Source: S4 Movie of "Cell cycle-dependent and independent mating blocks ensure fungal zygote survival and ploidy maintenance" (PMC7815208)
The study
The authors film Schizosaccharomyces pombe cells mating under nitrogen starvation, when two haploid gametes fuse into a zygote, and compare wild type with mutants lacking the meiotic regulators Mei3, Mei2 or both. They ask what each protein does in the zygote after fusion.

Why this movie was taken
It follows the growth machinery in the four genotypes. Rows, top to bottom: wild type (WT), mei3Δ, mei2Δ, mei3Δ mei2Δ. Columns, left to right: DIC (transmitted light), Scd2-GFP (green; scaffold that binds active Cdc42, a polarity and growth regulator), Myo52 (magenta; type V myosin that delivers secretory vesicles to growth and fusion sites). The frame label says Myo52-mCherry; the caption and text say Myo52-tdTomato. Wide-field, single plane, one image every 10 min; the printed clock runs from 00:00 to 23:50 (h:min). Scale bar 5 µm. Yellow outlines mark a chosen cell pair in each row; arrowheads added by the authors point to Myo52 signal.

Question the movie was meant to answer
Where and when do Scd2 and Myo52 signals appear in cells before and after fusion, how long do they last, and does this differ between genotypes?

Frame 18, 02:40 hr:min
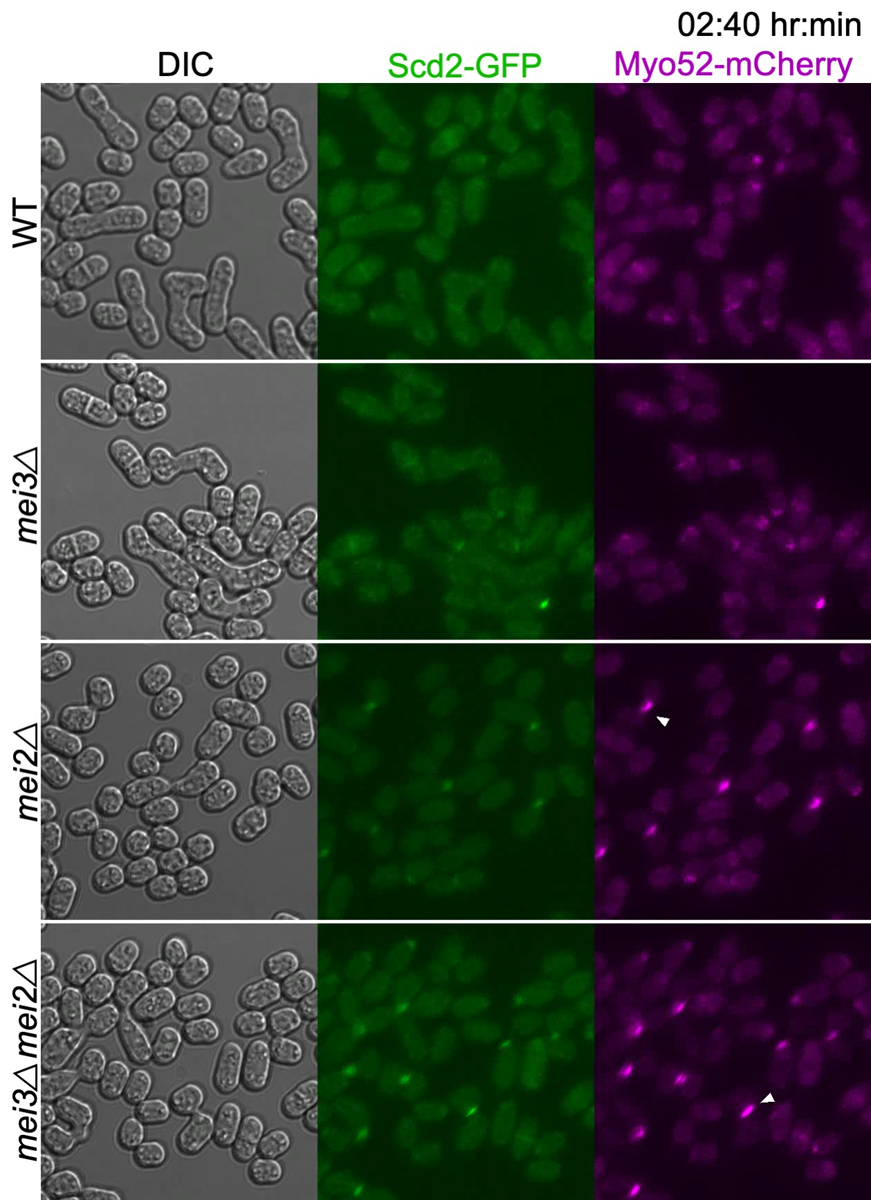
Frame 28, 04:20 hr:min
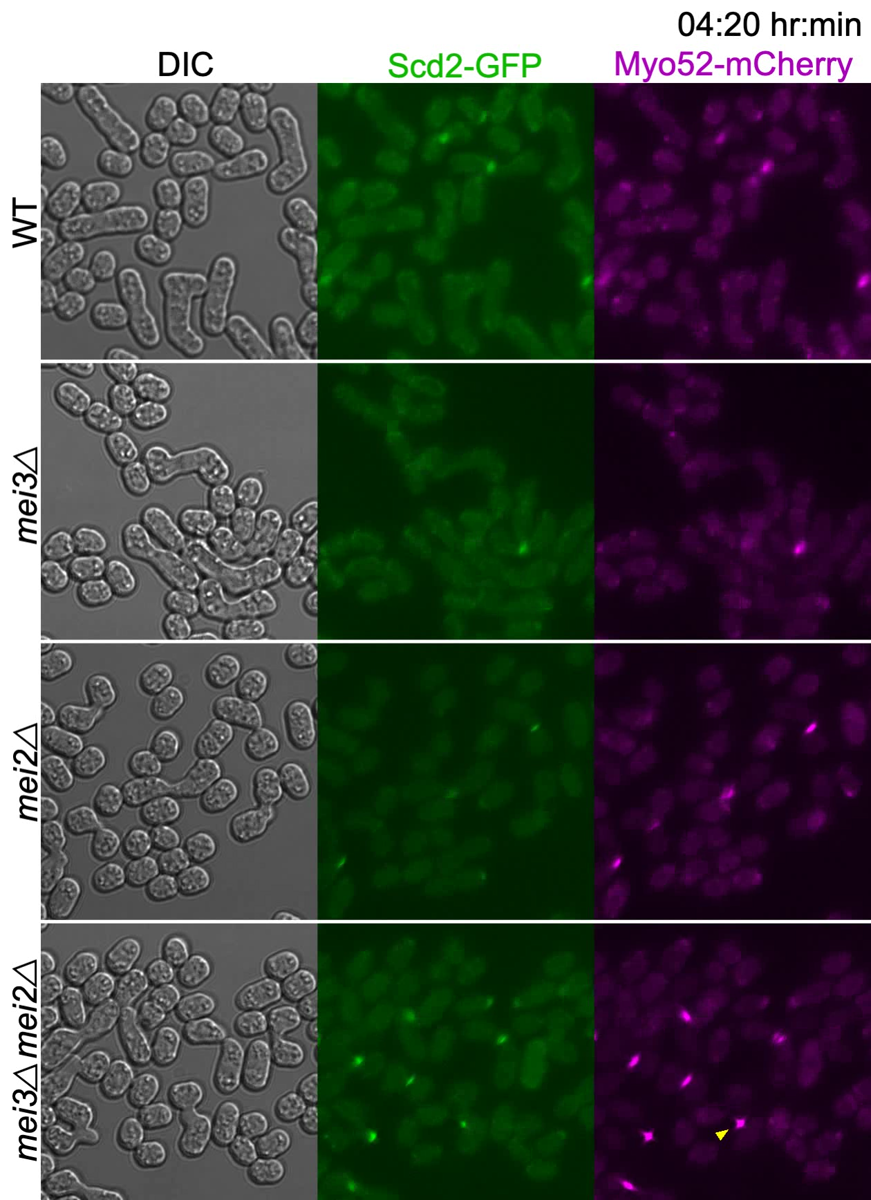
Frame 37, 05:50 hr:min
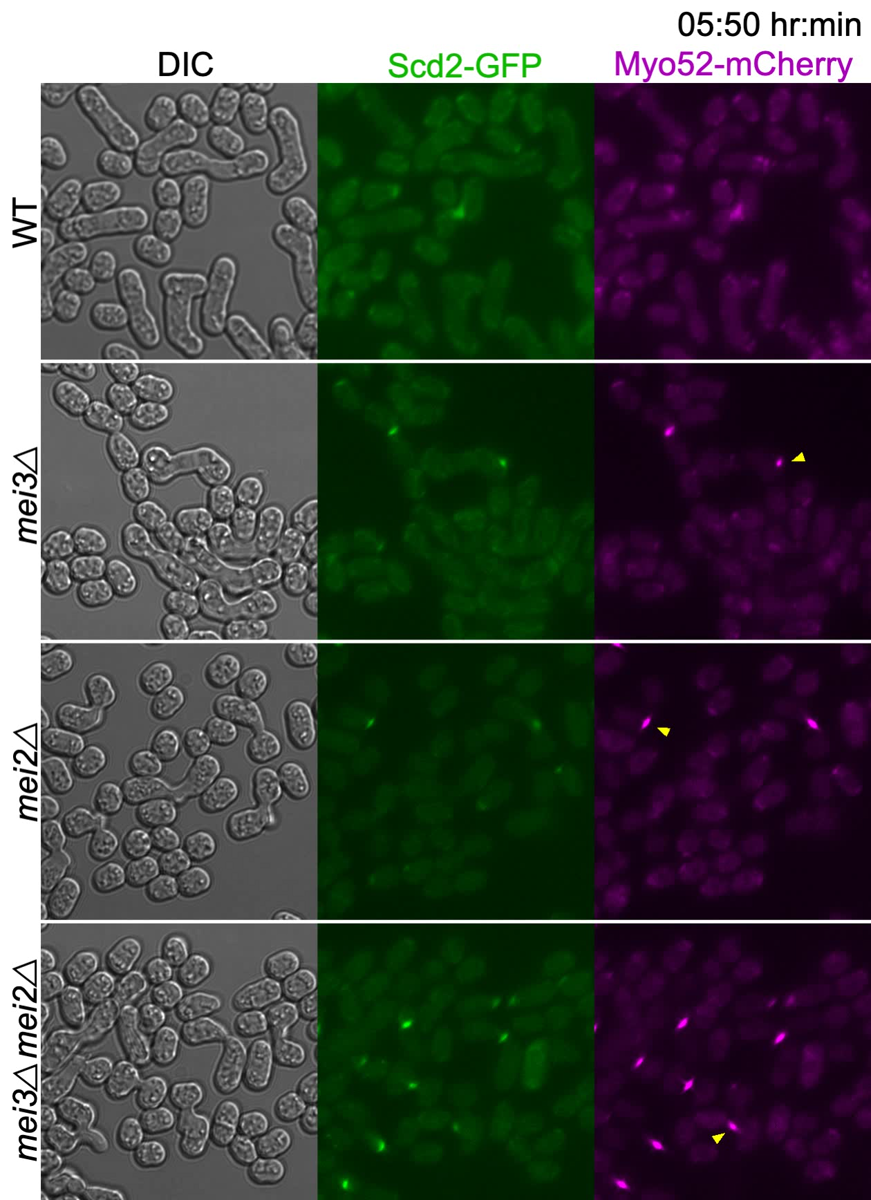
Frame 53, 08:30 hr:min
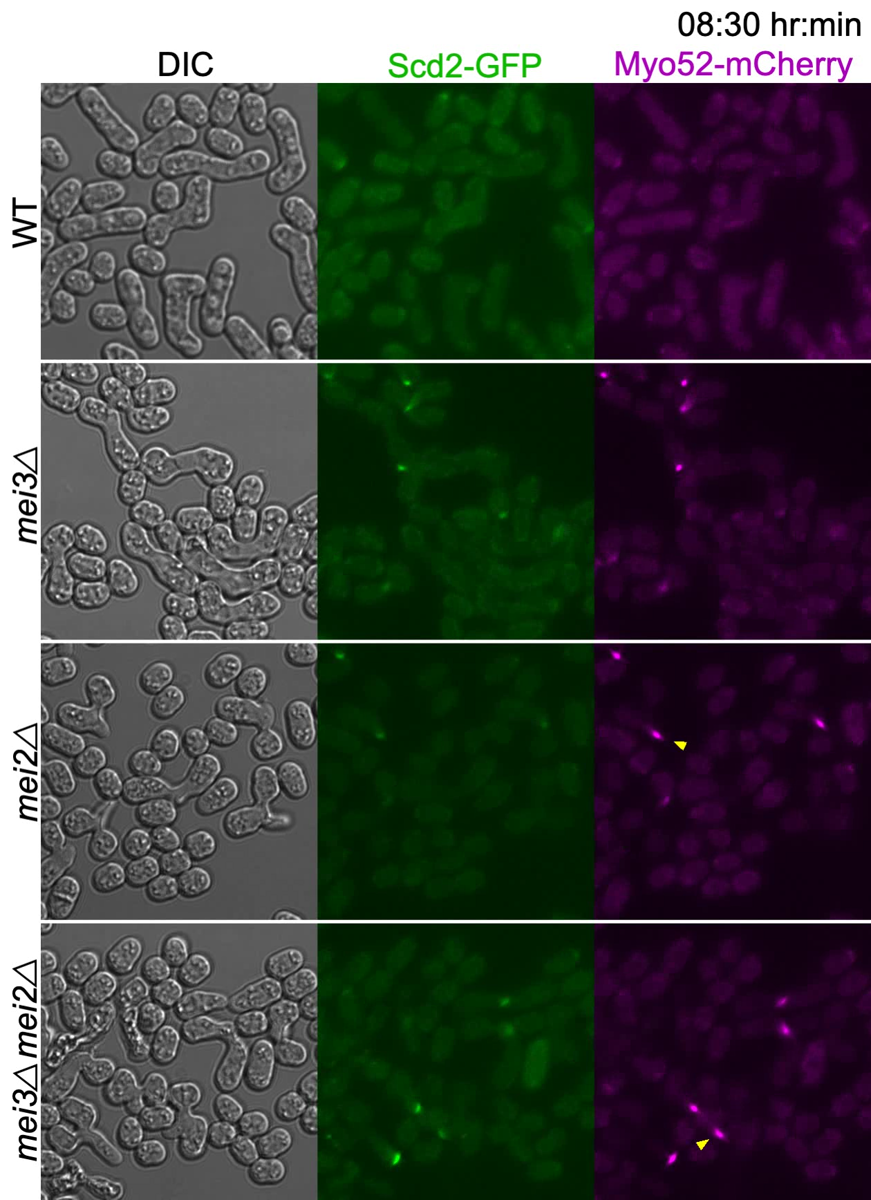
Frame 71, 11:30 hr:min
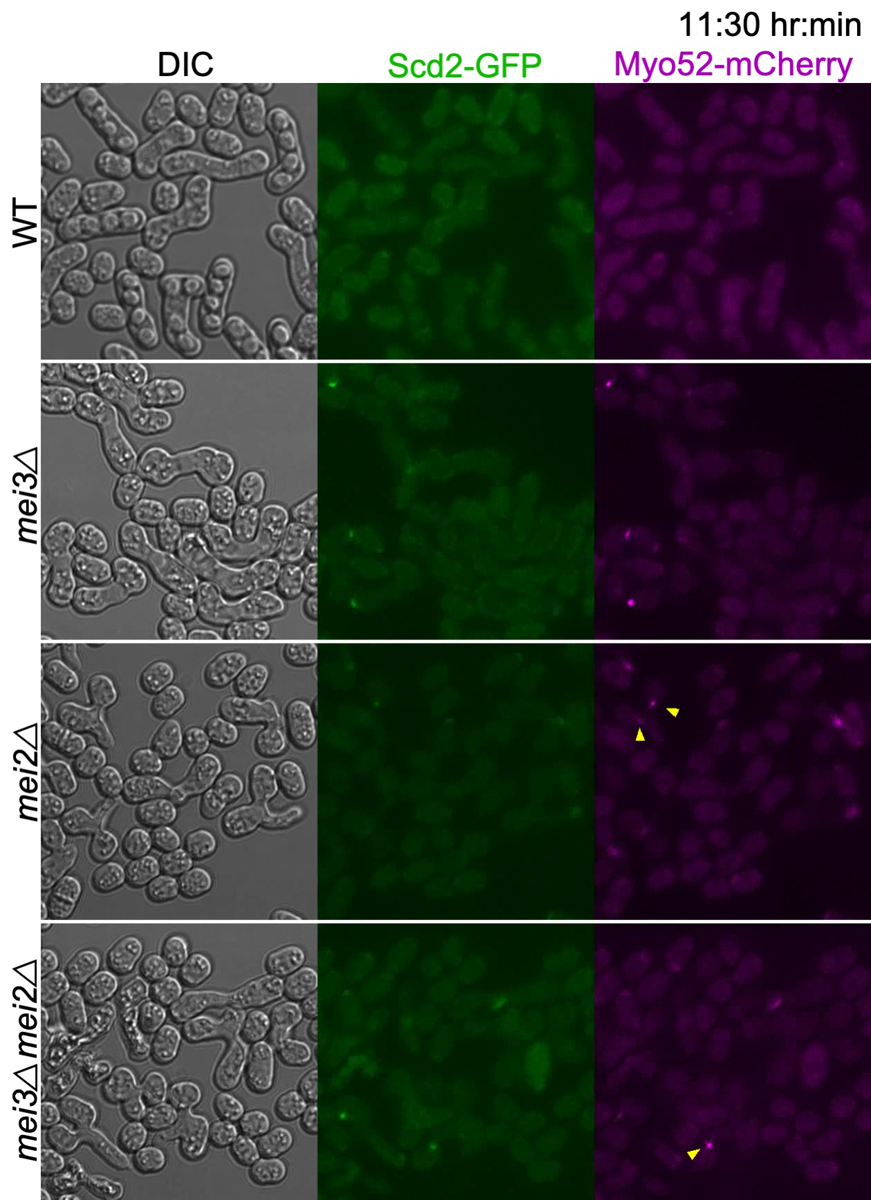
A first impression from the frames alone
The fusion focus outlives neck opening and slides onto the zygote flank, where it seeds an outgrowth. Seen: Scd2 dips and recovers between about 03:10 and 03:50 while Myo52 never visibly drops. The focus then leaves the neck for the side of one lobe and stays at the head of a projection for hours. The outlined wild-type, mei3Δ and mei2Δ pairs instead lose the focus before any new site appears. Inference: the zygote may convert a fusion focus directly into a mating-type polarity site, without a search phase. Focus disassembly and later re-polarisation would then be separable steps. Continued polarity is expected if the Mei3/Mei2 block is absent; the lateral translation of an intact focus is the less expected part.

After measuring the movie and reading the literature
Fusion spot survives mating and starts new growth
In 4 of the 5 fusing pairs we could follow of fission yeast lacking Mei3 and Mei2, the bright spot of growth machinery at the joining site did not disappear when the cells joined but moved aside, in the clearest pair to lead a new outgrowth, as the source paper already reports and plots.

Limits first. The movie has no cytoplasmic-mixing marker, is single-plane at 10-min steps, and its Myo52 display is saturated. An attempt to time fusion in S2 gave nothing clear. Physical continuity of one object therefore cannot be tested here.

When two fission yeast gametes fuse, the actin-based fusion focus normally vanishes and growth stops. The first reader saw the focus survive, slide to the flank and lead an outgrowth in the outlined mei3Δ mei2Δ pair. This is in the pixels. The spot leaves the neck at frames 21-23 as the DIC neck clears, is about 1.8 µm away by frame 28 and rides the projection to about 6.9 µm by frame 63; drift is only 0.6-1.8 px. Scd2 halves at frames 22-23 and recovers by 25. A search of the whole pair finds a single strong spot per frame in frames 18-31, never a neck and a flank spot together. 

In the double-mutant row, 4 of 5 pairs I could follow through fusion keep the focus; one loses it. The outlined wild-type, mei3Δ and mei2Δ pairs all lose it, 3 of 3. But a second mei2Δ pair keeps it through neck opening, losing it only at frames 46-49. The first reader's genotype contrast is thus a matter of which mei2Δ pair was outlined. One Fus1-GFP double-mutant zygote in S5 repeats the neck-to-flank move, and Scd2 in S14 persists only without Mei2.

The best explanation is a zygote that fails to leave the mating state, so its polarity patch often is not dismantled and carries on at nearby cortex. Persistence and displacement are seen; one intact assembly, the lack of a search phase and the self-signalling cause are inferred. Rapid loss and regrowth next door remains a live rival at about 30%. Spot orientation is no help, as elongated spots lie on two fixed diagonals.

The paper already says this. Its text states that patches in mei3Δ mei2Δ and mei2Δ zygotes frequently did not disassemble and projections grew from the neck region. S1E Fig shows the move from neck to side to projection, Fig 1H the trail, Fig 1I the lifetimes. Methods treat patches that dim or slide across the cortex as one patch. S2 Fig and Fig 7D show the same with Fus1 and Scd2. Only a distance for the early slide is left. Mobile patches are known in mating gametes. Verdict: real, repeated, already in the source paper.

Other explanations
1) Disassembly and new nucleation beside the neck within 10 min. Test needed: imaging every 30-60 s in 3D; cannot be run. For: Scd2 halves at frames 22-23; outlined mei2Δ visibly loses and regains a focus near the old site; the second mei2Δ pair does so 2.5 µm away. Against: Myo52 strong in every frame, no coexisting or missing spot in frames 18-31. About 30%.
2) Fusion comes after the slide. Test needed: a mixing marker in the same cells; absent from S4. In S2 the marker is present, but sampled frames of the double-mutant row gave no clear transfer to time, so this is untested. Against: the DIC neck clears at frames 21-25 and the spot then lies on one lobe; authors' later arrowheads are yellow (post-fertilisation). About 8%.
3) Drift, focus or a neighbour's spot. Tested: drift 0.6 px while the spot moves 11.7 px; both channels move together. Defocus can alter spot shape. Under 3%.

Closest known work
PMC7815208 (opened, the source): same event, same strains, described, shown and scored for lifetime. What is left is a displacement measurement for the early slide. PMC6070293 (selected passages opened): models a mating patch in gametes that appears and disappears, and contrasts it with laterally moving patches in earlier models; gametes, not zygotes. PMC9027094 and PMC10569529 (abstracts only): moving polarity sites in budding yeast before fusion. PMC5409535 and PMC9671092 (abstracts only): fusion focus formation and condensation; not opened for events after fusion.

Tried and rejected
Spot rotation as biology: rejected, two fixed diagonals dominate. Unique to the double mutant: rejected, a second mei2Δ pair and the paper's mei2Δ example do it. Universal in double mutants: rejected, pair F. Small steps as sole proof of continuity: weakened, since the tracker searches locally; replaced by the whole-pair search. Timing fusion from S2: no clear event. First orientation count gave no output, rerun as a check.

